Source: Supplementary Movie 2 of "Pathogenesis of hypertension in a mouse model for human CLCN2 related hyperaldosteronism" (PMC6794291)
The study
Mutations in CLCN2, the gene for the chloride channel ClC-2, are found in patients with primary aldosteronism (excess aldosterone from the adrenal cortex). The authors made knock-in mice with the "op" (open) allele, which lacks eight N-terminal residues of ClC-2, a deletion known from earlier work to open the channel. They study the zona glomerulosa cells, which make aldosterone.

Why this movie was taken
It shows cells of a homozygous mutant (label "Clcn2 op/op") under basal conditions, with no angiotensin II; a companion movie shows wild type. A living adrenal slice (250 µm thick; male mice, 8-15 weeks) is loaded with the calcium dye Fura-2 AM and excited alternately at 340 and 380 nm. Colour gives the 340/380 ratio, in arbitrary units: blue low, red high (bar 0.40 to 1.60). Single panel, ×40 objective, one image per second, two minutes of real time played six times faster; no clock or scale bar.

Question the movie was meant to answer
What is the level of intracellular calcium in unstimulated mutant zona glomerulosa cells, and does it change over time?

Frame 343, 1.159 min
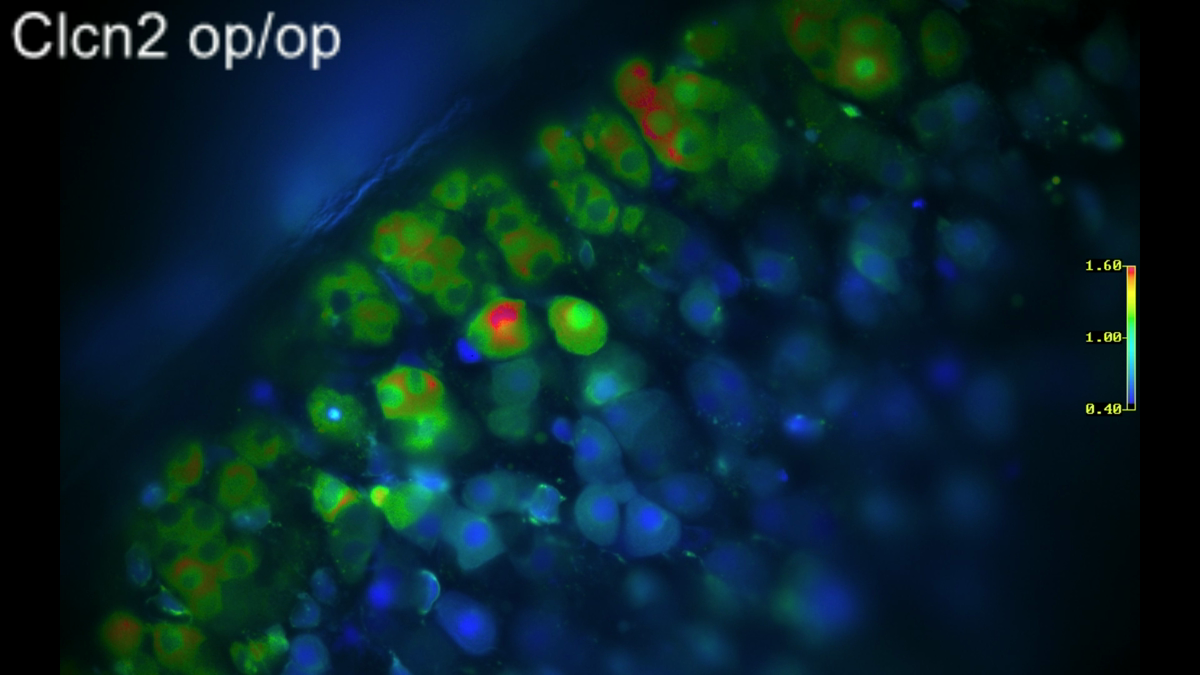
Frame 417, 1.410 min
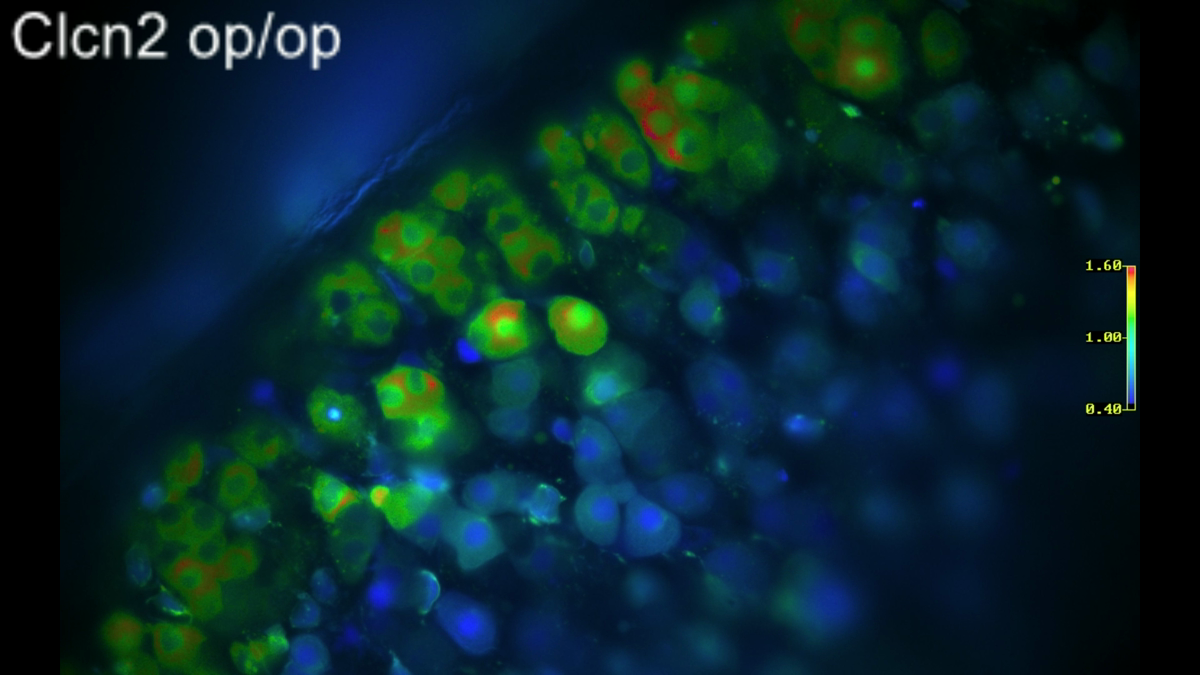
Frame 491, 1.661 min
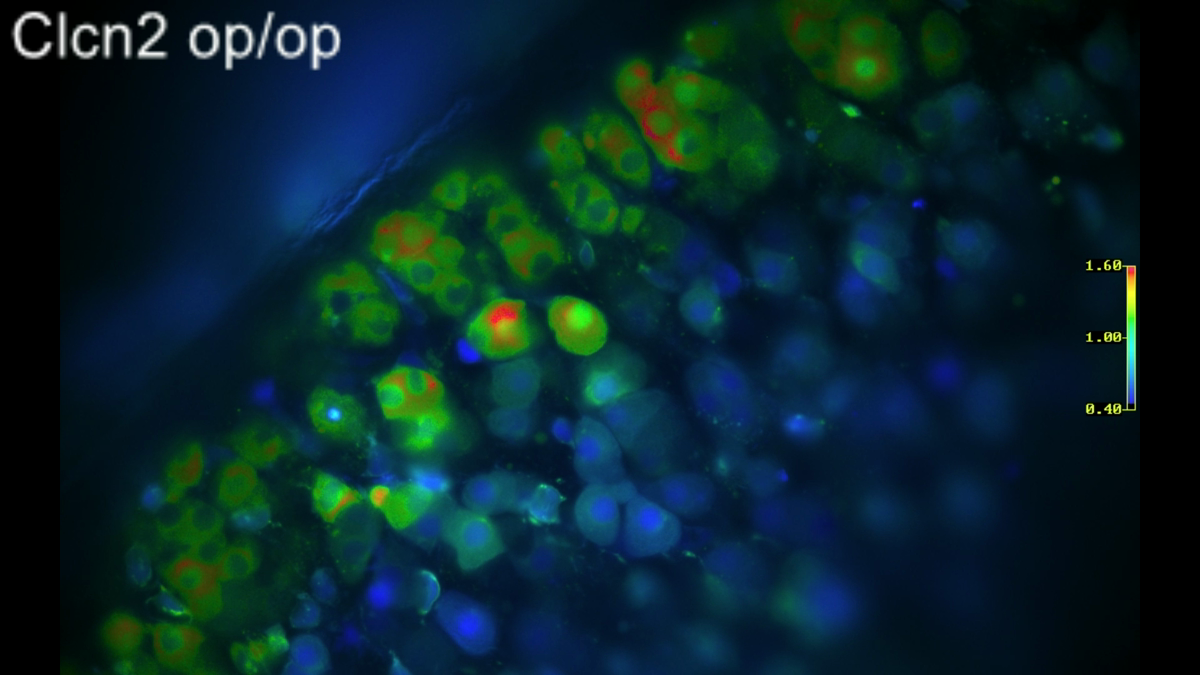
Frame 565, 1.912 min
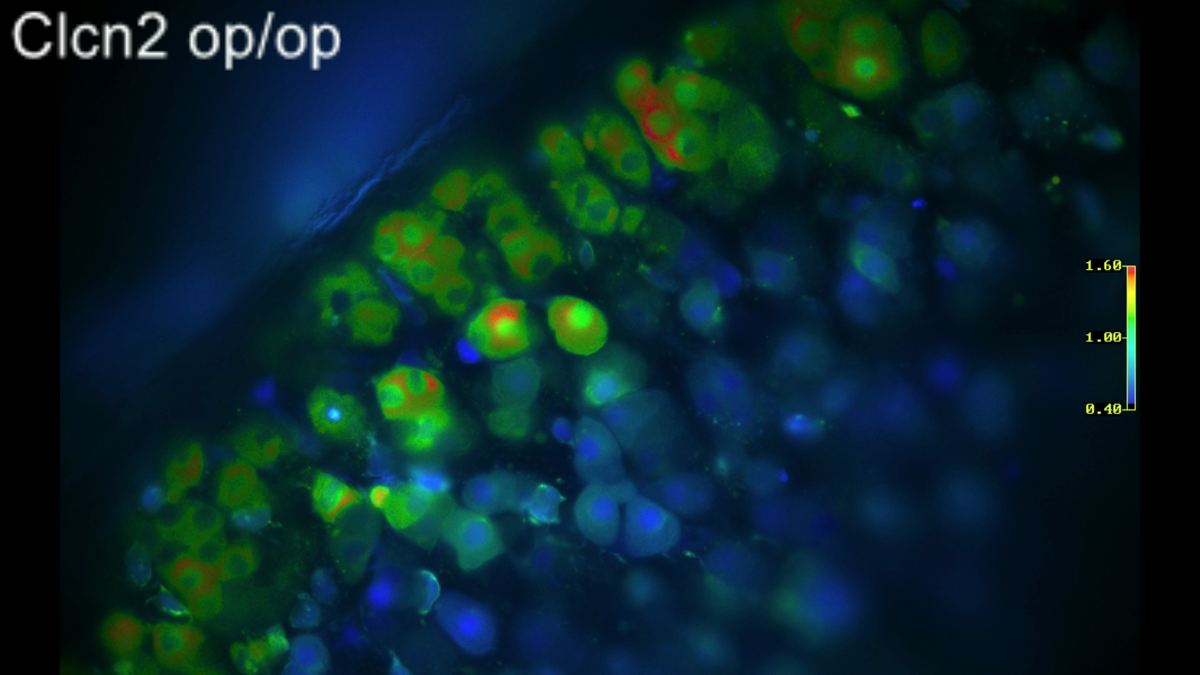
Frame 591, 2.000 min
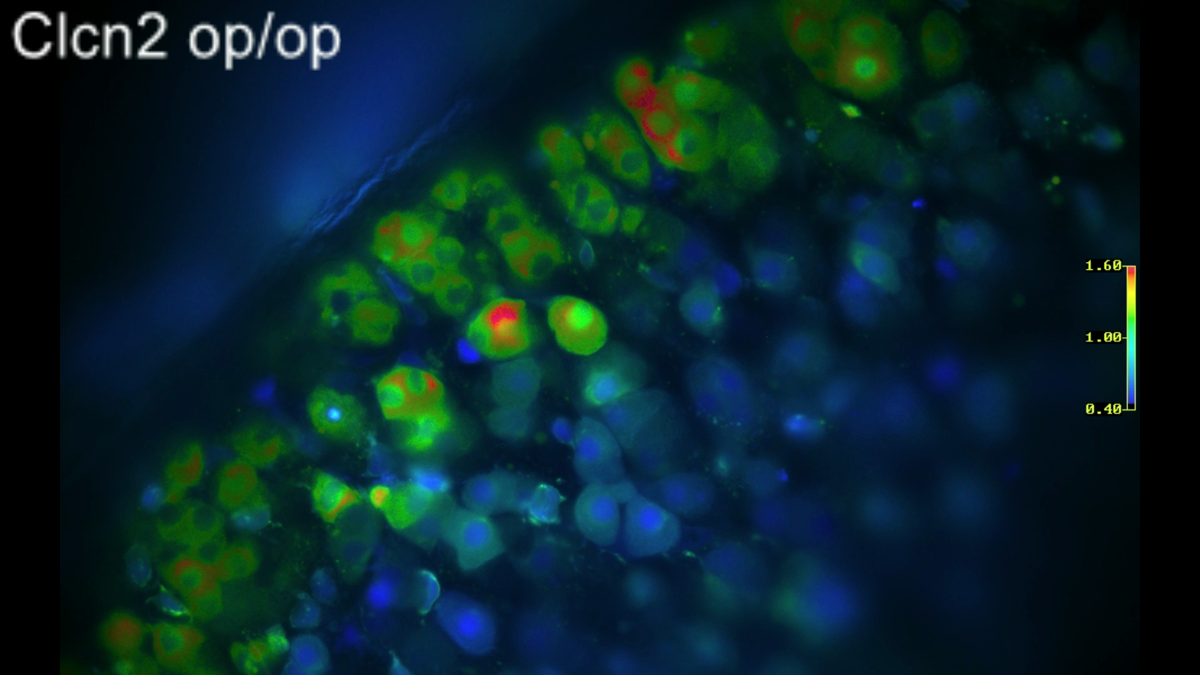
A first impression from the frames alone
In its last half minute the oscillator appears to fire in repeating triplets. From frames and notes: the last nine spikes fall at 1.427, 1.495, 1.546 / 1.644, 1.712, 1.763 / 1.864, 1.932, 1.983 min. The gaps are about 4, 3, then 6 s, and this order occurs in all three groups, so the groups start about 13 s apart. My notes called this uneven spacing, a membrane hovering near threshold. A repeated motif instead suggests bursting: a slower variable builds over about 13 s, shortens successive gaps, then resets the cell. Candidates (inference) are calcium-activated potassium current, store filling, or chloride loss through open ClC-2 weakening its own depolarising drive. The 4 versus 3 s difference is within the one-second sampling error; the 6 s pause is not. There are only three groups in one cell, and the pattern was found after the fact.

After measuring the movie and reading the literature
Uneven calcium pulses, not proven repeating triplets
In 1 of 12 pulsing sites measured in one mutant adrenal slice, the last calcium pulses came about 4, 3 and 6 seconds apart in the same order, but with only two pauses recorded this cannot be told from slow, irregular changes in pulse rate.

The tests that matter most cannot be run: this movie gives one image per second for two minutes, with no blockers. The test that can be run, a search over all 12 measured pulsing sites, does not support a repeating motif once the choice of cell is allowed for (p = 0.15 for any period).

The first reader's timing is correct. One cell just inside the outer clusters of an unstimulated open-ClC-2 slice ends the movie with gaps of 4,3,6,4,3,6,4,3 s. Calcium decays smoothly through both 6 s pauses, so no full-size pulse was missed, and other cells pulse independently, so it is not a recording artefact.

The inference of bursting is weaker. The whole record is 5,5,5,4,5,5,3,4,3,4,3,5,6,8,7,5,4,4,3,6,4,3,6,4,3 s. The first 'triplet' has no pause before it, leaving only two resets. The gaps fit one class better than two, and they show no memory at a lag of three. The first 17 gaps hold no comparable repeat, and nor, significantly, do the other 11 sites, although sites pulsing every 2-3 s are aliased by the sampling. Wild-type cells do not pulse and cannot test it.

Several results go the other way. In this cell alone, shuffled gaps reproduce the run rarely (p = 0.004 for period three, about 0.05 after 12 sites); smooth drifting surrogates give 0.006-0.05, while conservative Markov surrogates give 0.13-0.32. Sub-second fits keep the order, assuming equal pulses. The last three declining stretches, 8,7,5,4,4,3, then 6,4,3 twice, look like a run-down and reset. I therefore leave bursting as possible, not shown.

Pauses themselves are real and not unique: another site has 6 of 33 gaps of 6 s or more, in no repeating order. What causes the pauses is untested; potassium current, stores and chloride loss are all conjecture.

The source paper reports that 62% of op/op cells oscillate and plots uneven traces in Fig. 4; I found no interval analysis in the text, Figs 3-4, Supplementary Fig. 4 or the review file. Grouped calcium spikes with pauses are known under angiotensin II in wild-type mice (PMC7125102) and are more frequent in another ClC-2 mutant (PMC6856192).

I conclude (inference, about 73%) that this is an ordinary irregular oscillator that briefly looked repetitive. Imaging such cells at 10 Hz for ten minutes would settle it.

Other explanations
1. True grouped firing with a slow variable of about 13 s (about 24%). For: the p values above; gaps shorten five times in a row after the long pause in the sub-second fit (p=0.023, post hoc). Against: two resets, one cell, no split of gaps into short and long; the preceding trough or peak does not predict the next gap (Spearman 0.14, -0.13), though a hidden variable need not show there. Other cells can pause: site (189,75) has 6 of 33 gaps of 6 s or more (CV 0.78) but no repeating order (p3 0.87), so pauses alone do not make a fixed rhythm. Potassium current, stores and chloride loss are untested: the slice was given no blocker.
2. Slow drive from a neighbour (about 2%): right-hand cell's level correlates weakly with the rate (r=0.29, p=0.057, one of seven sites); no pulse-locked coupling.
3. Missed full-size pulses (under 1%): smooth decay through the pauses.
4. Display or acquisition artefact (under 1%): sites pulse independently.

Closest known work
Nearest: PMC6856192 (opened passages), ClC-2 R180Q mice: more Ang II-evoked bursts (at least three spikes, under 4 s quiescence), intra-burst rate unchanged, negligible basal spiking. Same channel and grouped spikes; differs in mutation and need for Ang II.
PMC7125102 (opened): Ang II bursts in wild type, spikes about 2.2 s apart, median burst 11-15 s and 6-9 spikes, pauses over 5 s; bursts modelled as Poisson. CPA did not inhibit spikes and iberiotoxin had no significant overall effect, which argues against stores and gives no support to BK there.
PMC12598149 (opened): bursts of at least three events, gap cut-offs 5.3-5.6 s, so a 6 s pause would split bursts by that rule.
PMC12852535 (opened) and PMC4428839 (opened): spiking rates and oscillation background only.
PMC3261773 (abstract only): bursting model in pituitary cells.
Left as new: only the fixed 4-3-6 order without Ang II, and that is unproven.

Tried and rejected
Missed full-size pulses and steady-sampling or display artefact: excluded. Saturated colour: repeated in four signals including a non-saturating region. Pause predicted by peak or trough: no. Neighbour drive: weak. A 13 s spectral line: not prominent even in the last 40 s; the 4.33 s line there is also just the mean gap. First onset list had one error, corrected in a check. Two failed colour-bar reads. The first draft compared only five other sites; a check extended this to 11. Onset detection at sites with 2-3 s gaps misses some small pulses and is aliased, so those are weak controls. Not possible here: faster or longer recording, blockers, membrane voltage.

